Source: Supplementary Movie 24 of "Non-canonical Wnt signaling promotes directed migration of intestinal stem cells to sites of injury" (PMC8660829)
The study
The authors image living, whole-mount intestines from adult female Drosophila ex vivo to study how intestinal stem cells (ISCs) behave after tissue damage, caused by feeding the gut-damaging bacterium Ecc15 or by laser ablation, and which genes affect that behaviour.

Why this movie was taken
It belongs to a set in which cell cycle progression is altered. ISCs overexpress Wee1, a negative regulator of Cdk1, and the fly was fed Ecc15, normally for 16 h before dissection. Grey signal is a cytoplasmic fluorescent protein (eYFP/GFP) expressed in ISCs. Single panel, R4 region of the posterior midgut, spinning disk confocal, one frame every 10 min; printed clock (hours:minutes:seconds) 00:00:00 to 02:30:00. Coloured dots with trailing lines are manual tracks of individual ISCs, placed at the protrusion edge or, in cells without a protrusion, the most distal part of the cell cortex. No scale bar; similar movies in the paper are 81 µm wide, but the size of this one is not confirmed.

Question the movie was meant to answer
How do the shape and position of ISCs overexpressing Wee1 behave over time in an infected gut?

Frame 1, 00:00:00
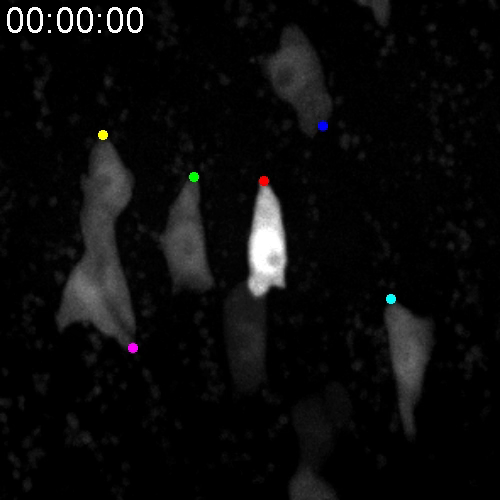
The intestinal stem cells (ISCs) of this posterior midgut lie at the base of the epithelium, between the large enterocytes and the basement membrane over the visceral muscle. Only the ISCs carry the cytoplasmic reporter, so the dark spaces between them are presumably filled mostly by unlabelled enterocytes. In other work, Ecc15 damages enterocytes, and stress and cytokine signals from them drive ISCs to divide and replace the losses. Here the ISCs overexpress Wee1, which inhibits Cdk1 and should hold cells before mitosis. The movie therefore asks whether ISCs that are hindered from dividing still change shape and move in an infected gut.

At the start, none of the clearly visible ISCs is rounded up as in mitosis, consistent with a block but not proof of one. Several are elongated and tapered, roughly along a shared axis: the brightest cell narrows to a blunt tip, and the cell at the far side of the field draws out into a thin tail. Such polarised shapes suggest protrusions, though one frame cannot show whether they are extending. Some ISCs touch, including a joined group whose boundaries are unclear, possibly earlier siblings. Brightness differs widely between cells, probably reflecting reporter level or depth rather than activity.

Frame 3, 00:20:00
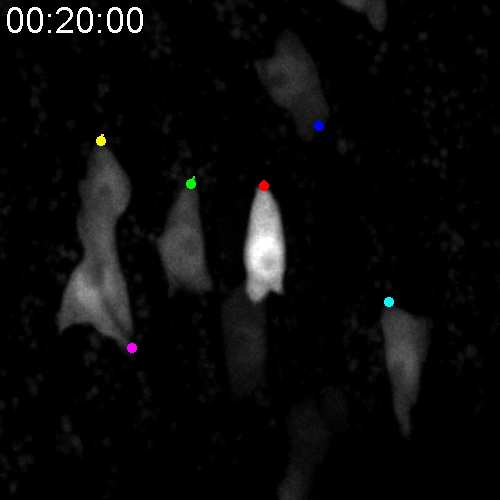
The ISCs largely hold their shape and place over these 20 minutes, with no protrusion clearly extending and no cell rounding up or dividing. The small movements look mostly passive. The brightest cell's tip and its rear edge shift the same way by about the same amount, and the uppermost tracked cell also moves as a unit, by similar small steps in each ten minutes. The gut wall beneath them has probably drifted or relaxed slightly, carrying the stem cells along.

The joined group, its paler neighbour and the long-tailed cell each become marginally shorter. This could be slight tip retraction, but mild tissue compression or a focus change could produce it too. ISCs dim across the field, more likely from bleaching or focus than from reporter loss.

Persistent tapered shapes fit cells held in interphase by Wee1-inhibited Cdk1, but 20 minutes without mitosis is too short to demonstrate a block. So far these ISCs are polarised in shape without detectably migrating.

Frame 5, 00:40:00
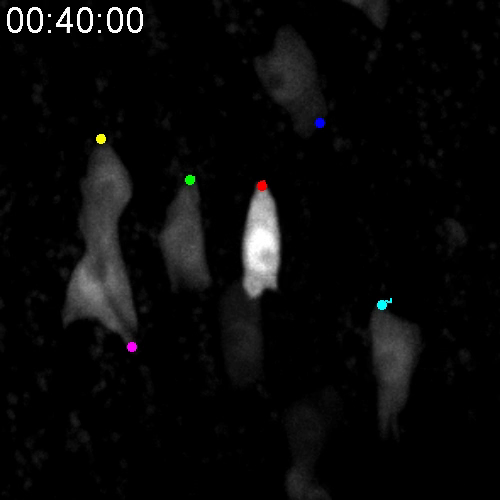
One stem cell now appears to change shape: the long-tailed ISC replaces its single tapered tail with a broader end split into two short prongs. This happens in the second ten minutes, as its body shifts sideways toward the brightest cell and the tail swings further than the body. The dimmest ISC beside it and the dim cell touching the brightest one step the same way in the same ten minutes, so the gut wall is probably moving under all three. The cell gains little or no length, and each prong is dimmer than the single tail was, as expected if the tail was caught in two positions while the tissue moved. In other midgut imaging, tissue movement during capture of an optical stack does blur and duplicate cells (PMC6277200). The ISC could instead be remodelling its actin-rich cortex at that end, but the fork alone does not show it.

The other tracked ISCs stay put apart from small shifts; the joined group's free lower corner draws in slightly, while its tracked tip holds. No ISC rounds up or divides, so Wee1-expressing cells remain interphase-like in shape, without clear migration.

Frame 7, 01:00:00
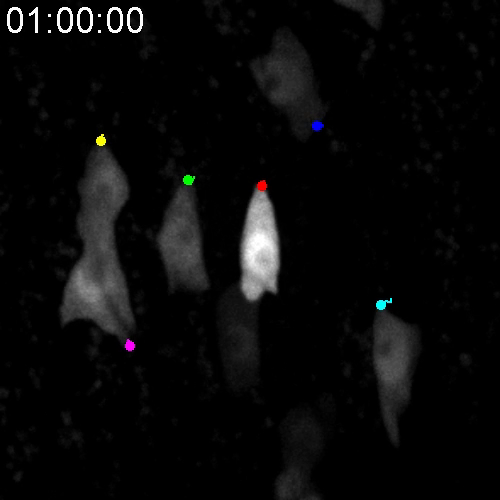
The Wee1-expressing ISCs remain polarised but stationary, and the one clear shape change reverses. Within the first ten minutes the long-tailed ISC loses its forked end. The prong nearer the brightest cell disappears and the other continues as a single tapered tail, reaching slightly farther while the opposite tracked end holds. The cell may have withdrawn one short actin-supported prong and kept the other, but a fork present in a single frame fits tissue movement better than protrusion turnover. A small dark spot is now clearer in this cell, and the faint neighbouring object has gone, so the optical section has probably changed as well. Such spots sit inside a larger, brighter oval in several ISCs. The reporter probably fills the nucleus there and is excluded from the nucleolus.

The joined group's two tracked tips draw in slightly, then mostly recover, so neither is a lasting retraction. Most other ISCs slip a little in a common direction, the dim ones near the brightest cell somewhat more, as expected if the gut wall is carrying them. After an hour, no ISC has rounded up or divided, consistent with Cdk1 inhibition.

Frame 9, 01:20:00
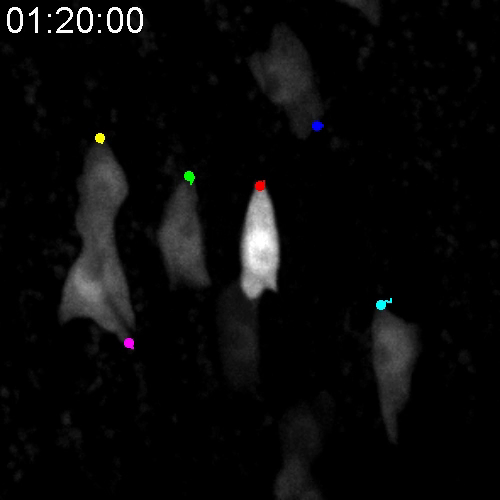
The stem cells stay anchored and keep their polarised shapes, with no lasting protrusion growth, migration or division visible over these 20 minutes. Most of the small displacement is shared: both tracked tips of the joined group and the tip of its paler neighbour slip the same way by similar amounts, as expected if the gut wall is carrying them. The opposite ends of the joined group move in the same direction, so it is neither stretching nor contracting appreciably.

The long-tailed ISC keeps its single taper, and the fork does not return. Its tail tip draws in only about as far as its neighbours drift, too little to call retraction. The notched rear of the brightest ISC also persists, so this cell's outline is stable rather than cycling through prongs.

After 80 minutes, the absence of mitotic rounding still fits Wee1 holding Cdk1 inactive. The stable shapes suggest little net cortical remodelling, but without control cells here, this movie cannot attribute that quiescence to Wee1.

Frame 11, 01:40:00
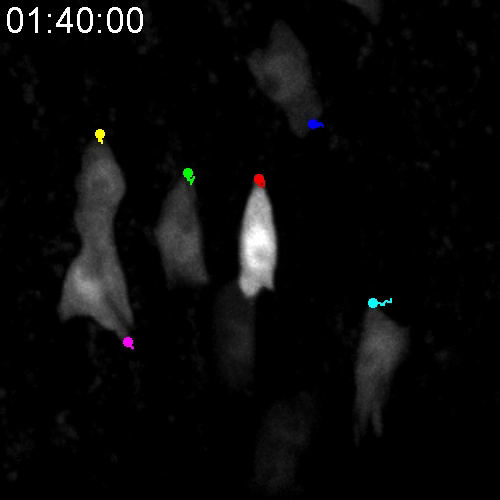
The long-tailed ISC's tail forks again, and the tissue around it moves at the same time. It hardly changes in the first ten minutes; in the second, its body shifts toward the brightest cell, the tail swings further, and two prongs replace the one tip with little gain in length. It could be re-extending a second actin-supported prong. However, the dim cells nearest it move the same way by a similar amount and lose their two-lobed outline, and the dark spot in its own nucleus blurs. The brighter cell that touched these dim cells at the field's edge also fades from view. The earlier fork accompanied a sideways shift too, so local gut-wall movement or tilt, perhaps from visceral muscle, is the better explanation: it would change which parts of the cells are in focus and could record one moving tail twice.

The brightest ISC's tip advances slightly more than its rear, too little to distinguish from drift; the other tracked ISCs hold their shapes. No ISC rounds up or divides, still consistent with Wee1 restraining Cdk1.

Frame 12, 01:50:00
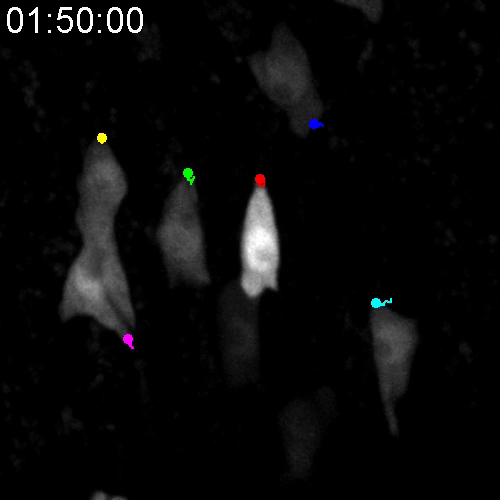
The long-tailed ISC swaps its fork for a single tapered tail again, and the tissue around it moves back too, so passive movement of the gut wall explains this change best. Its body shifts away from the brightest cell and the tail swings much further, while the tracked blunt end barely moves. The dimmest ISC nearby shifts a similar distance in the same direction and regains its two-lobed outline. A bright labelled cell also appears at the field's edge near the joined group, while the brighter cell beneath the dimmest ISC stays out of view, so this side of the tissue has probably tilted as well as slid. Real prong retraction is not excluded, but would not explain the neighbours' changes.

The other ISCs slip only slightly the same way, and the joined group's two tracked tips draw in marginally, too little to call contraction. Inside two steady cells, the paler neighbour and the uppermost tracked ISC, the dark spot that is probably the nucleolus lies closer to the tracked end than ten minutes earlier. The nucleus may be turning, or the optical section may have changed. No ISC rounds up or divides, so the population remains interphase-like, polarised and essentially in place, still consistent with Wee1 restraining Cdk1.

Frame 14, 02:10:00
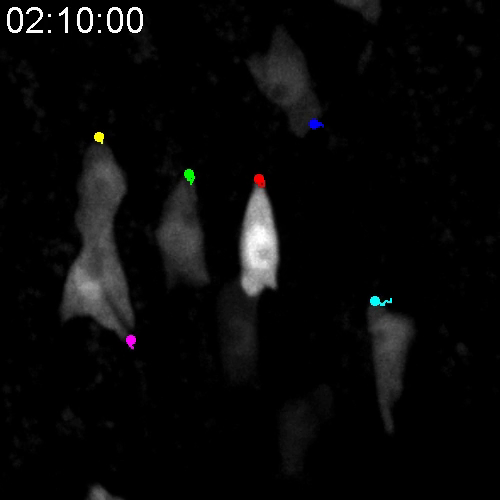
The Wee1-expressing stem cells stay in place and keep their polarised, interphase-like shapes; none rounds up or divides, now over 130 minutes. The long-tailed ISC again shifts slightly toward the brightest cell, mostly in the first ten minutes, but this time its tail stays single. A small sideways shift therefore does not bring a fork. Gut-wall movement still fits best, because the dimmest ISC slips the same way. The dark spot inside the uppermost tracked cell's bright nucleus sharpens while the long-tailed cell's fades and returns nearer its blunt end, so the optical section or the nuclei's orientation is changing while the cell outlines hold. If these spots are nucleoli, their presence also argues against mitosis, when nucleoli normally disassemble.

The joined group's two tracked tips move marginally apart, roughly undoing their earlier draw-in, so this is small fluctuation rather than protrusion growth. A rounded shadow remains faintly visible in its upper lobe, as it has intermittently since the start, apart from the dark patch below. The upper shadow could be a nucleolus and the lower one a boundary between cells, so the group may contain at least two cells, possibly siblings.

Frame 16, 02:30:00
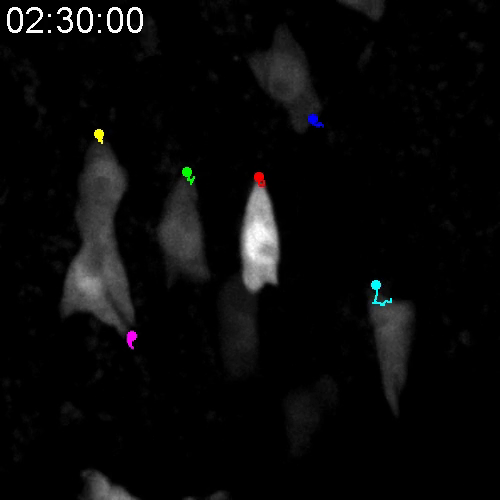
The long-tailed ISC briefly forks a third time, and the wall movement carrying it again looks like the cause. In the first ten minutes its tail swings far toward the brightest cell and splits into two thin prongs while the dimmest ISC shifts the same way; in the second, both swing back and the tail is single. So forks have appeared with the larger swings, but not with the smaller shift at 02:10:00.

By the end, this cell's blunt end and tail tip have moved the same way by similar amounts, as has the dimmest ISC, and the bright cell at the field's edge has slid farther into view with a second one appearing beside it. Its long track segment is therefore probably mostly passive transport, not migration. A faint cap of reporter now reaches just beyond the blunt end, where the track point sits. It could be a thin, short protrusion or a part of the cell, or of another, lying at a different depth, and one frame cannot tell which. The other tracked ISCs slip much less, suggesting local deformation, perhaps from visceral muscle. The paler neighbour's dark nuclear spot moves partly back toward its middle.

Over 150 minutes no ISC visibly rounds up or divides, consistent with Wee1 restraining Cdk1. They remain polarised without convincing active migration, but linking this to Wee1 requires control cells.

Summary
In other work, Ecc15-damaged enterocytes send stress and cytokine signals that drive ISCs to divide (PMC3022776). Here the ISCs overexpress Wee1, which restrains Cdk1 and should hold them before mitosis. At 00:00 the labelled ISCs were elongated and tapered, and none was rounded up. No tracked ISC visibly entered mitosis or divided through 02:30, and their outlines and arrangement largely persisted. The brightest ISC kept its tapered tip and notched rear at almost constant length. Frames every ten minutes should catch most divisions, since midgut mitoses last about 43 minutes on average in other live imaging (PMC6277200).

The long-tailed ISC changed most. Its tail forked at 00:40, 01:40 and 02:20, and was single again by the next frame each time. All three forks came with a same-direction step of the dimmest ISC, suggesting that gut-wall motion or tilt exposed different sections of the cell or recorded its moving tail twice. A brighter cell at the field's edge faded from view by 01:40 and another entered at 01:50. Between 01:50 and 02:30 the long-tailed cell's blunt end and tail moved the same way by similar amounts, as did the dimmest ISC. Passive transport probably explains most of its displacement, though a faint cap beyond its blunt end at 02:30 might be a short protrusion. Reporter dimming fits bleaching or a focus change.

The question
The movie answers this partly. Over 150 minutes, the Wee1-overexpressing ISCs kept elongated, polarised shapes and stayed close to their starting neighbours, with no convincing sustained protrusion growth or active migration. The frames at 00:00, 01:20 and 02:30 show this best. Their tracked points end roughly 0.6 to 3.4 µm from where they began, if the field is 81 µm wide. In the study's Movie 2, of infected ISCs without Wee1, four tracked nuclei end about 6 to 11 µm away in 160 minutes. That comparison favours reduced movement here, but it tracks nuclei rather than cell edges and compares single guts. The long-tailed ISC is the exception in shape (00:40) and position (01:50 to 02:30), but both changes fit tissue movement better than crawling. Small protrusion changes cannot be excluded. The movie cannot by itself show that Wee1 caused this stability: it contains no infected ISCs without Wee1, shows neither infection nor Cdk1 activity directly, and 150 minutes without mitosis does not prove arrest.

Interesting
First, most ISCs are elongated along roughly one axis, yet their sharper ends point in opposite directions. Visceral muscle or basement-membrane fibres might set the axis but not the direction. The alignment is fairly clear; its cause is a guess. Labelling muscle and collagen IV, then disrupting each, would test it.

Second, gut-wall movement is uneven: the long-tailed and dimmest ISCs move much farther than the others after 01:50. Local muscle contraction or tissue relaxation could strain ISCs and perhaps engage mechanosensitive pathways. I am fairly confident of the uneven movement, but not of any effect. Marking muscle and matrix, relaxing the muscle and imaging ISC calcium would test both.

Third, several ISCs show a small dark spot inside a brighter oval, probably a nucleolus in a reporter-filled nucleus, and it changes place while the cell outline holds. In the joined group's paler neighbour it shifts toward the tracked tip by about a fifth of the cell's length by 02:00, then partly returns. The nucleus might be turning or repositioning without the cell migrating, but tilt could mimic this. I am fairly confident of the shift, less so of its cause. Nuclear and nucleolar markers with volumetric imaging would resolve it.

